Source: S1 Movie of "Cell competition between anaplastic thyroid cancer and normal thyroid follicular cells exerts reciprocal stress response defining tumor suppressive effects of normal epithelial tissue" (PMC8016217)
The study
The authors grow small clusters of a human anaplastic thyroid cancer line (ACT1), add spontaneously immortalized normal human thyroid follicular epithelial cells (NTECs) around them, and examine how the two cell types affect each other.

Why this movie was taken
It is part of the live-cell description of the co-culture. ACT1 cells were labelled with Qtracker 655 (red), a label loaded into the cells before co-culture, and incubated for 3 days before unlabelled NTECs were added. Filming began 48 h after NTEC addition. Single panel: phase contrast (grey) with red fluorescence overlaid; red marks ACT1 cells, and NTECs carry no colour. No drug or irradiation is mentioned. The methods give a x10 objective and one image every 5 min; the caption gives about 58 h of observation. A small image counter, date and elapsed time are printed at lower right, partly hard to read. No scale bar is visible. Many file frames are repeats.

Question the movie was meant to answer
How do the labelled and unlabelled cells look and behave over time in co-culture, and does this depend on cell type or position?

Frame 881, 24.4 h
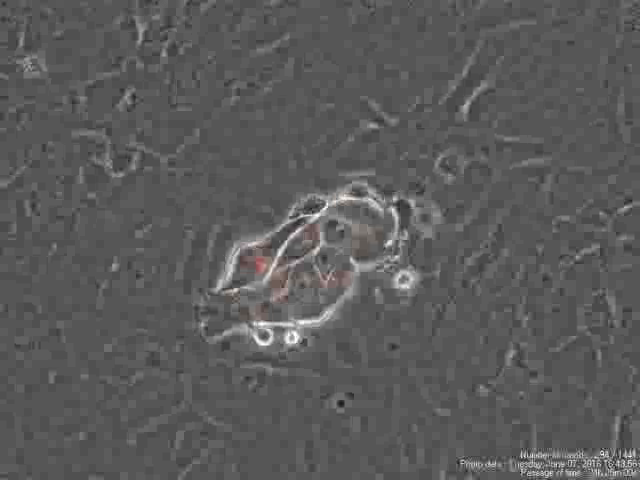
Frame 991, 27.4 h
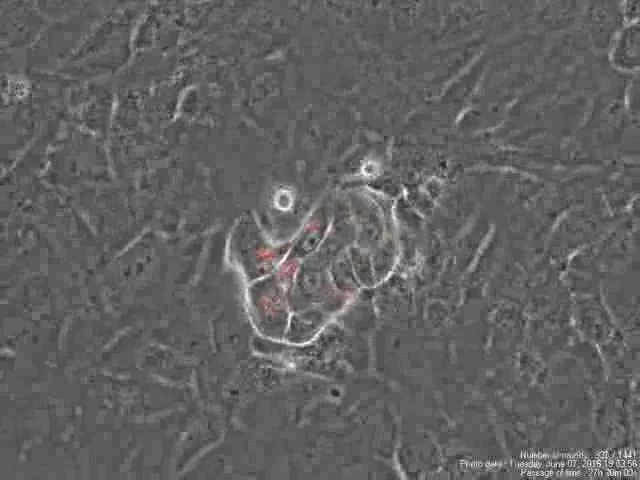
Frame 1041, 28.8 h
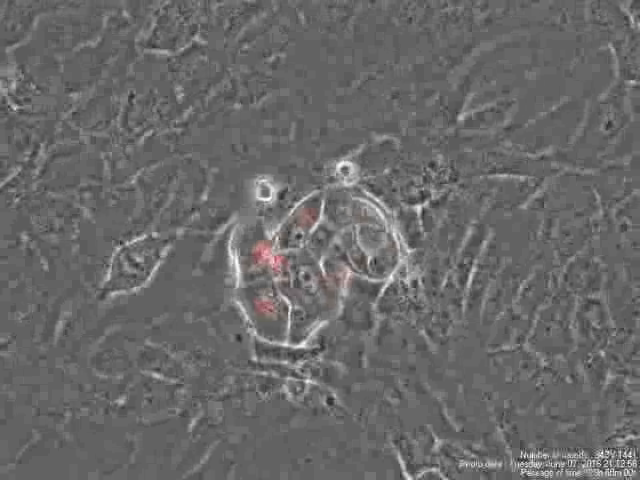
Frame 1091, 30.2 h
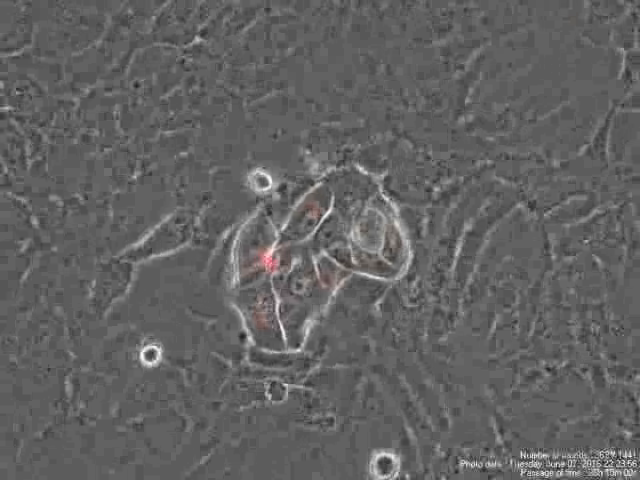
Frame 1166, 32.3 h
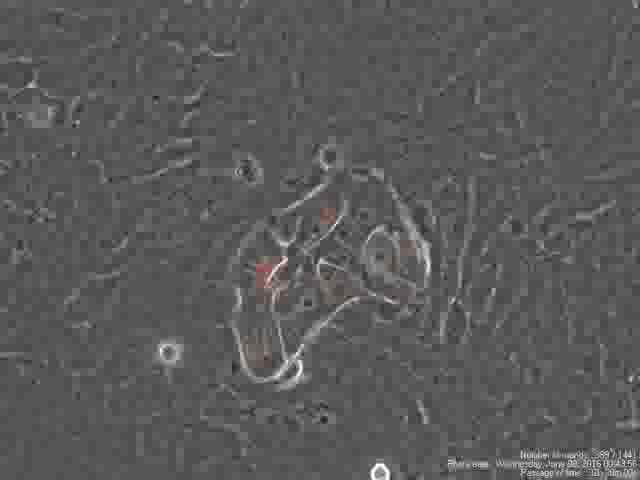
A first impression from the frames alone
Cancer cells do not visibly divide for 58 h but become very large and flat, while normal cells keep dividing around them. Seen: no clear ACT1 division, whereas unlabelled cells round, cleave and flatten many times, once right against the margin (37.9-38.3 h). Island area rises about 2.5-fold from 24.4 to 58.0 h, and the central cells end thin, wide, low in contrast, with widely spaced nuclei and prominent nucleoli. Established: anaplastic cancer cells are expected to proliferate readily, and enlarged, flattened, non-dividing cells are a common but non-specific senescence-like shape. Inference: the small island may be growth-arrested or stressed inside a normal sheet, so the interaction could be reciprocal: neighbours die, cancer cells stall. Flattening alone, label-loading stress or missed divisions could also explain it.

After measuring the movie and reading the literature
Cancer island spreads without recognised cell division
In one film of one patch of about ten thyroid cancer cells, no cancer-cell division was recognised in 58 hours while the patch roughly doubled in area by flattening; stalled growth beside normal cells is the source paper's own main result, and only the flattening is not described there.

The tests that would settle this could not be run: there is no film of cancer cells alone, no nuclear marker, and no cancer-cell division to show what one looks like inside a packed patch. What follows is one patch in one film.

A patch of about ten labelled anaplastic thyroid cancer cells sits in a sheet of normal follicular cells. The first reader said it never visibly divides, yet becomes large and flat, while its neighbours divide.

The pixels mostly agree. At 13-20 min spacing, finer in doubtful windows, I recognised 0 divisions in about ten cancer cells over 58 h. The same inspection plainly shows an unlabelled cell against the margin dividing at 37.9-38.2 h. Nuclei counted by eye stay near ten, within about two, although the last count is the highest. During a contraction at 19.5-24 h cells mound up and nuclei blur. One or two divisions may have been missed; a doubling is unlikely.

Island area, outlined by hand, stays at 16-20 thousand px2 for a day, then climbs to 34-40 thousand: 2.5-fold from 24.4 h, 2.4-fold from the start, 2.0-fold from 18 h, less if the uncertain last outline is left out. Part is a cell piled on the right lobe for about 12 h that re-spread. With nuclei roughly constant, area per cell has about doubled (inference).

The interpretation is half right. Stalled cancer growth and a two-way interaction are the paper's own result: smaller clusters, Ki-67 loss in cluster centres, less phosphorylated RB, more p27. The film alone cannot show arrest or its cause. Cells at the cluster edge keep Ki-67, and this patch is nearly all edge. Senescence is untested here and not favoured: the text singles out p27, and senescence staining was reported for irradiated normal cells only. Label stress or a slow clone remains possible; a related label did not slow another cancer line.

What I did not find in the paper is the spreading. The co-cultured clusters I could view look compact, and the Discussion invokes compaction and crowding. This patch thins instead. That may be a small-island peculiarity or follow from space freed by dying neighbours. The second movie cannot test it, and several figures could not be displayed.

Verdict: observation largely real for this one patch, main meaning already published; low interest.

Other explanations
1) One or two ACT1 divisions missed (about 25%; a doubling under 5%). For: mounding at 19.5-24 h, heavy compression, no ACT1 mitosis as control, slightly higher last count. Against: nuclear counts nearly flat, NTEC division readily seen.
2) Senescence proper (about 10%). For: large flat shape. Against: shape is non-specific; of p21, p16 and p27 the text singles out p27 as profoundly raised (the Fig 7 image itself would not display), which fits quiescence better; beta-galactosidase was reported for irradiated NTECs only. Untested here.
3) Qtracker or imaging stress, or an intrinsically slow clone (about 20%, can coexist). For: no labelled ACT1-only control; about ten cells roughly five days after ACT1 plating, against hundreds in the paper's day-8 monoculture, so it may have been slow before filming. Against: Qtracker 800 did not change growth or colony formation of Tca8113 cells (PMC2790115), a different line and dye.
4) The area rise is only relaxation of a contracted, piled island (about 35% as a main part). For: minimum at 24.4 h, a piled cell re-spreading at 41-44 h. Against: final area is also 2.4 times the 0.3 h and twice the 18.2 h area.

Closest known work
Nearest, opened: PMC8016217 (the source) - same cells, same suppression and reciprocal effect, with Ki-67, RB and p27; differs in using larger, compact clusters at end points and not describing spreading. What is left as new is only that one small island spread and thinned while no division was recognised. PMC2790115 (opened by keyword): Qtracker 800 does not slow Tca8113 growth; bears on the label rival, different cell type. Not opened, search openings only: PMC2174930 (Qtracker does not alter embryonic stem cell proliferation), PMC4012735 and PMC5342771 (p27 in contact-inhibition arrest), PMC3424640 (enlarged flat shape in senescent fibroblasts), PMC10160549 (ATC cell senescence after D2 inhibition).

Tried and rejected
LoG nucleolus counting: 24-64 detections per island at the displayed threshold, dominated by edges and compression, and it neither rose nor fell steadily; rejected. Bright-ring count over the field: mixes dead cells, dividing cells and bright edges; rejected. Candidate ACT1 mitoses at 2.3-4.5 h and 28.5-41 h: reclassified as mounding or piling; 19.5-24 h remains unresolved. The idea that the area rise came only from a contracted baseline: not enough, since 0.3 h gives 2.4-fold, though 18.2 h gives only 2.0-fold. S2 movie as a repeat: too coarse.

